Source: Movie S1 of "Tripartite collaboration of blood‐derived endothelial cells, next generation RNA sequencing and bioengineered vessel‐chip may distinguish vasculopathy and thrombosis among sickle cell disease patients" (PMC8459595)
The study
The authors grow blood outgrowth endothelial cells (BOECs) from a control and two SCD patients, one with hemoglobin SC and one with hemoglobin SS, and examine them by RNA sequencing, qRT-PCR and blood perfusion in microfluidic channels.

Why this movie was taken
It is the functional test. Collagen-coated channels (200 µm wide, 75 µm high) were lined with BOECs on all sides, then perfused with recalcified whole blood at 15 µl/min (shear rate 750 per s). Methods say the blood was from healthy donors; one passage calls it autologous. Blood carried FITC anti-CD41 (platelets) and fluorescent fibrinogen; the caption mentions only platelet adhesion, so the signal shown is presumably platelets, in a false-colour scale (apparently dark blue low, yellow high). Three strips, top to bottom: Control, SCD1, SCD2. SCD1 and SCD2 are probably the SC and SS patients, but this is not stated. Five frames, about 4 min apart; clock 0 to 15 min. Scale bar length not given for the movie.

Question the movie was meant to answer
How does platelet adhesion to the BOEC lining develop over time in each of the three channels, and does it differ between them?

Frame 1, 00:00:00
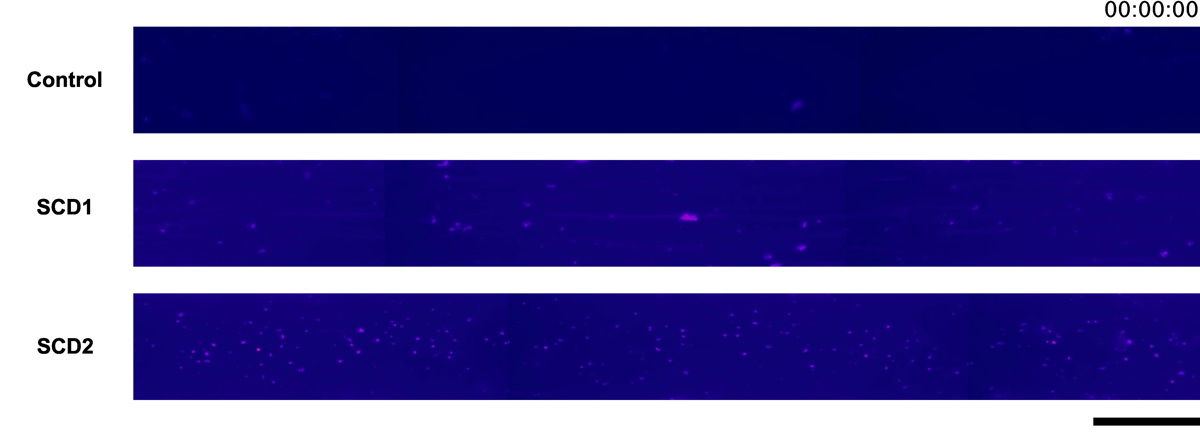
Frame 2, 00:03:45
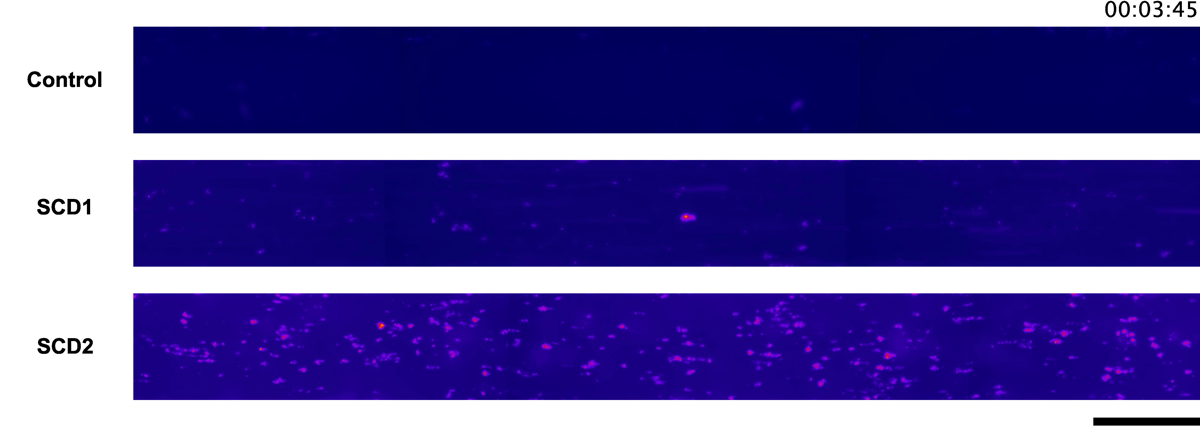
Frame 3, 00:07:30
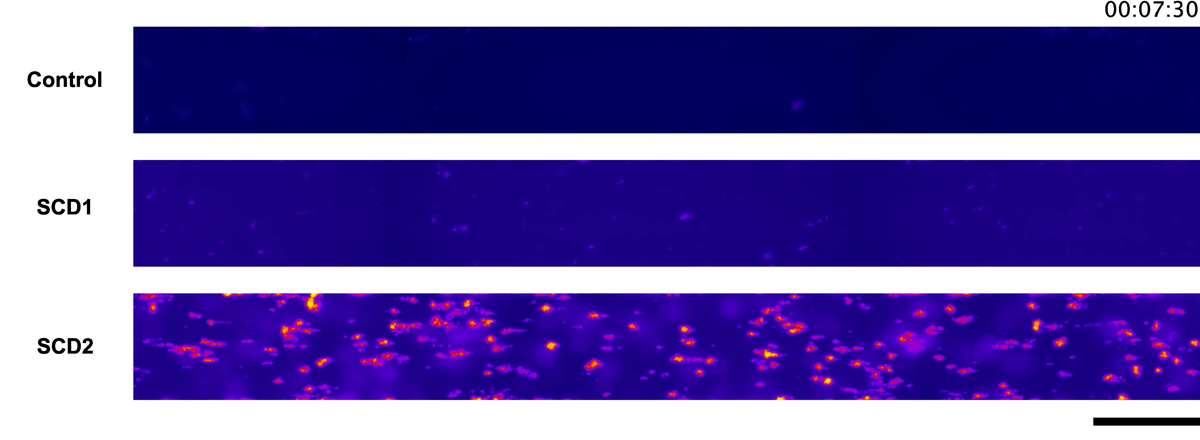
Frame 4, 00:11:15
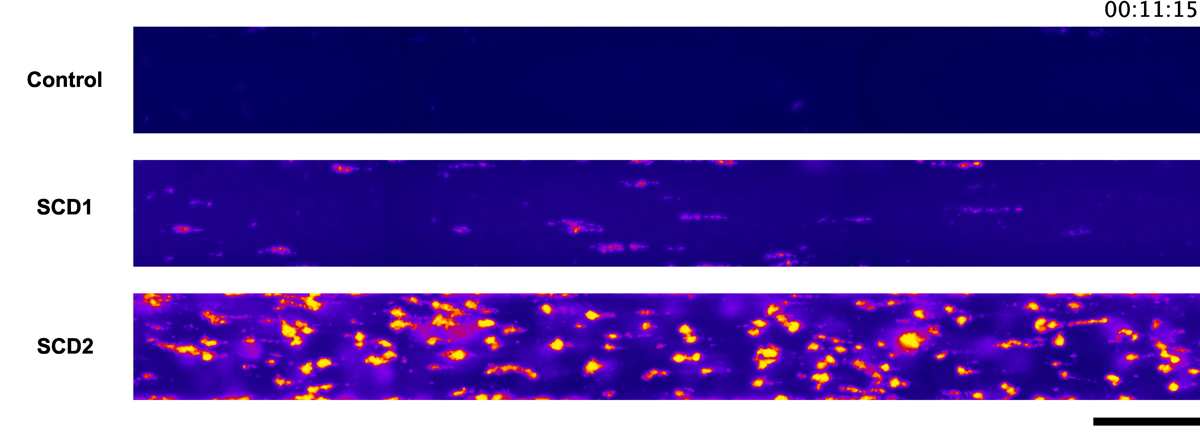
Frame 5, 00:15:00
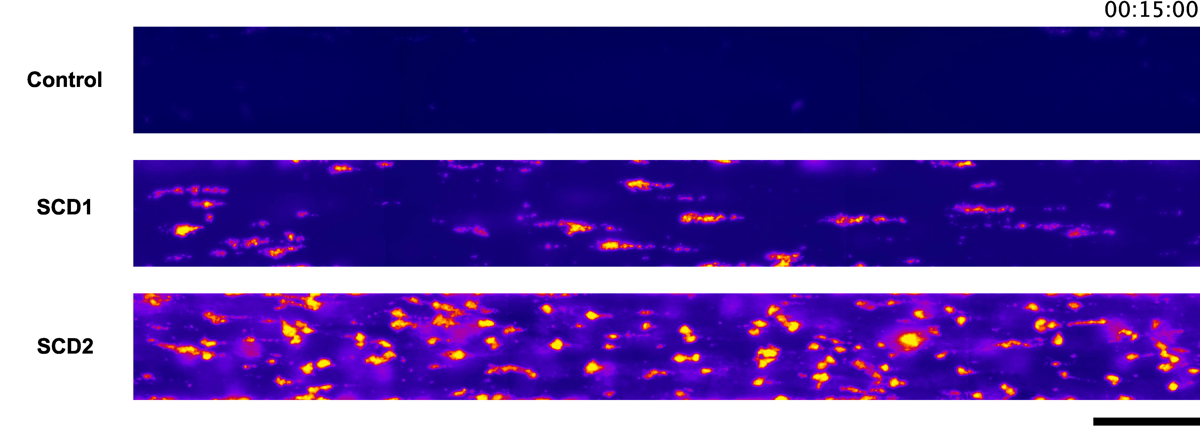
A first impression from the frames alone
Lagged, near-synchronous ignition of growth along SCD1. Seen: SCD1 has no net gain for 7.5 min. Bright aggregates then appear within one frame interval at widely separated sites along the channel, and nearly all grow by 15:00. Inference: independent slow growth at each patch should give scattered start times, so common timing suggests a shared trigger. Candidates are thrombin build-up in the recalcified blood, delayed endothelial release of VWF or P-selectin, or a flow change. SCD2 may cross the same threshold earlier, already between 0 and 3:45, so the donors could differ in threshold rather than in final capacity. Four-minute sampling limits how tightly synchrony can be claimed.

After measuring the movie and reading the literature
Platelet clumps surge late in SCD1 channel
In the first patient's channel (one channel, five pictures) a few platelets stick and partly come off again for about 7.5 minutes, then 19 of 22 clump sites at least double in brightness within one 4-minute gap, mostly where platelets already sat; whether they start together, and what triggers them, cannot be told.

The question was whether platelet growth in the SCD1 channel waits and then starts together at many places, implying a shared trigger.

What would settle it is missing: faster imaging, a thrombin readout or inhibitor, and a flow record. The synchrony test that could be run came out against a firm claim. Of 18 interior sites, 4 show no gain by 11:15; the other 14 start near 9.5-11.0 min if growth is linear, but 3.2-8.9 min if it is cubic. More sites first cross threshold in the last interval (19) than in the one before (13), although by another criterion sites new at 15:00 carry only 5.6 % of the light.

The wait and the surge themselves are seen. SCD1 coverage ran 0.36, 0.39, 0.15, 2.78 and 9.8 %, while Control stayed flat. Of 22 sites present at 11:15, 19 had more than doubled since 7:30 and 21 grew further by 15:00.

Two details change the description. The lag is not quiet: between 3:45 and 7:30, flux over 86 spot positions halves (p = 7e-7), and 18 of the 22 later clump sites get dimmer. Spot width and registration are steady, so this is not defocus or drift. And growth does not begin at random places: 17 of 22 first growth sites overlap platelets present at time zero, against 9.2 by chance, and 13 of 16 under a stricter interior test. SCD2 agrees, with 62 of 78 against 38.6. Sites new in the last SCD1 frame are not clearly seeded (7 of 13, p = 0.09). Only 43 % of the initial spots more than doubled.

The cause is untested. Steady accumulation from time zero is disfavoured at 20 of 22 sites, but an amplification delay at each site would look like a shared trigger. A bulk signal alone is unlikely to suffice, because many adherent platelets do not grow. Perfusion or imaging may have changed: streaks vanish and background rises just when platelets are lost, though SCD2's background steps up similarly.

SCD1 shifted by 7.5 min roughly resembles SCD2 at lower coverage. That is one channel each, time zero is undefined, and the blood source is described inconsistently.

The paper shows the movie but, in the text and figures I read, analyses endpoint adhesion only. The nearest known result is the reaction, growth and saturation course of recalcified blood (PMC7113244). What remains is site-level seeding and loss before growth in one SCD1 channel: a new case of a known kind, with modest interest.

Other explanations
1. Change in perfusion or imaging between frames 2 and 3. FOR: flow streaks of frames 1-2 gone in frame 3 (index 0.37, 0.38, 0.21), background 20 -> 24 across tiles, platelets lost in that interval. AGAINST: spots change unevenly (43 % halve, 17 % rise), so not pure gain; width unchanged, so not focus; later aggregates are flow-aligned (median aspect 2.6-2.8). Ambiguous: SCD2 background also steps 21 -> 25 as its growth begins. About 0.2 as main cause of the timing.
2. Shared bulk trigger such as thrombin rising since recalcification. FOR: take-off in 9 of 10 axial bins, no axial order (growth ratio vs x, 16 sites, rho 0.14, p = 0.62), though axial order would be uninformative at about 17 mm/s (arithmetic from Methods). AGAINST: Control flat; 57 % of initial SCD1 spots did not more than double; synchrony not established. It would also need a permissive surface. About 0.25, overlapping with the best explanation.
3. Different time zero or blood age between channels. Time zero is not defined. Untestable. About 0.2 for a material contribution.
4. Delayed endothelial VWF or P-selectin release. No direct test. Elongated SCD1 clumps (2.6-2.8 vs 1.4-1.8 in SCD2) are compatible but also follow from downstream growth. About 0.1.
5. Hidden accelerating growth at seeds, each on its own clock, with no trigger. FOR: under cubic growth 9 of 14 onsets fall before 7.5 min. AGAINST: frame 3 dimmer than frame 2 at 18 of 22 sites. About 0.15.
6. Constant-rate accumulation from t = 0: disfavoured at 20 of 22 sites. Below 0.05.

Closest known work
Nearest: PMC7113244 (opened by passages). Recalcified citrated blood shows 'a steady reaction time, a growth phase, and saturation'; heparin shifts the curve. Same: lag then growth. Differs: collagen-coated, stenosed channels, pressure readout, no endothelium. Left as new here: site-resolved seeding and loss before growth on SCD patient endothelium, in one channel.
PMC4963439 (opened by passages; related design): TNF-dose-dependent platelet adhesion and fibrin-containing teardrop thrombi on HUVECs, virtually none on quiescent cells. I found no lag or site-by-site analysis.
PMC6064720 (opened by passages): fibrin onset about 300 s over collagen, about 100-150 s with tissue factor. Differs: platelets accumulate continuously, no endothelium.
PMC8745329 (opened by passages): thrombus and fibrin start around 4 min on collagen/TF, slower without TF. No endothelium.
PMC7368055 (opened by passages): platelet priming precedes fibrin; TF enhances thrombus build-up. Microspots.
PMC3552855 (opened by passages): lag defined as time to 1 % coverage, longer at 750/s than at lower shear; attributed to protein adsorption on collagen.
PMC11877278 (opened by passages): recalcified healthy blood at 750/s over plasma-stimulated hiPSC-ECs; no lag analysis found.
PMC8459595 (source): same movie, endpoint only.

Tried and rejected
Defocus or drift for the frame-3 dip: rejected (profile unchanged, frames 1-3 shifts below 0.5 px). Pure gain change: disfavoured (uneven spot changes). Static blob as brightness reference failed (nan) and seam steps were too small to calibrate gain. Tight synchrony from linear extrapolation: withdrawn, since quadratic and cubic growth move and widen the onsets. Axial wave: no trend. Growth ratio vs distance from the centreline significant at one of three thresholds (rho -0.61, p = 0.01): dropped. Switch-like start by exponential back-projection: threshold-dependent. Seeding of all frame-5 sites: weak against frame 1 (62 % vs 49 %, p = 0.07), stronger against frame 3 (56 % vs 36 %, 0 of 500 shifts). Sites new in frame 5: mostly not significant; against frame 3, interior only, 3 of 6 (p = 0.01) and 4 of 6 (p = 0.02), but 0 of 6 strictly against frame 1. SCD2 plateau not interpreted (display may be clipped).

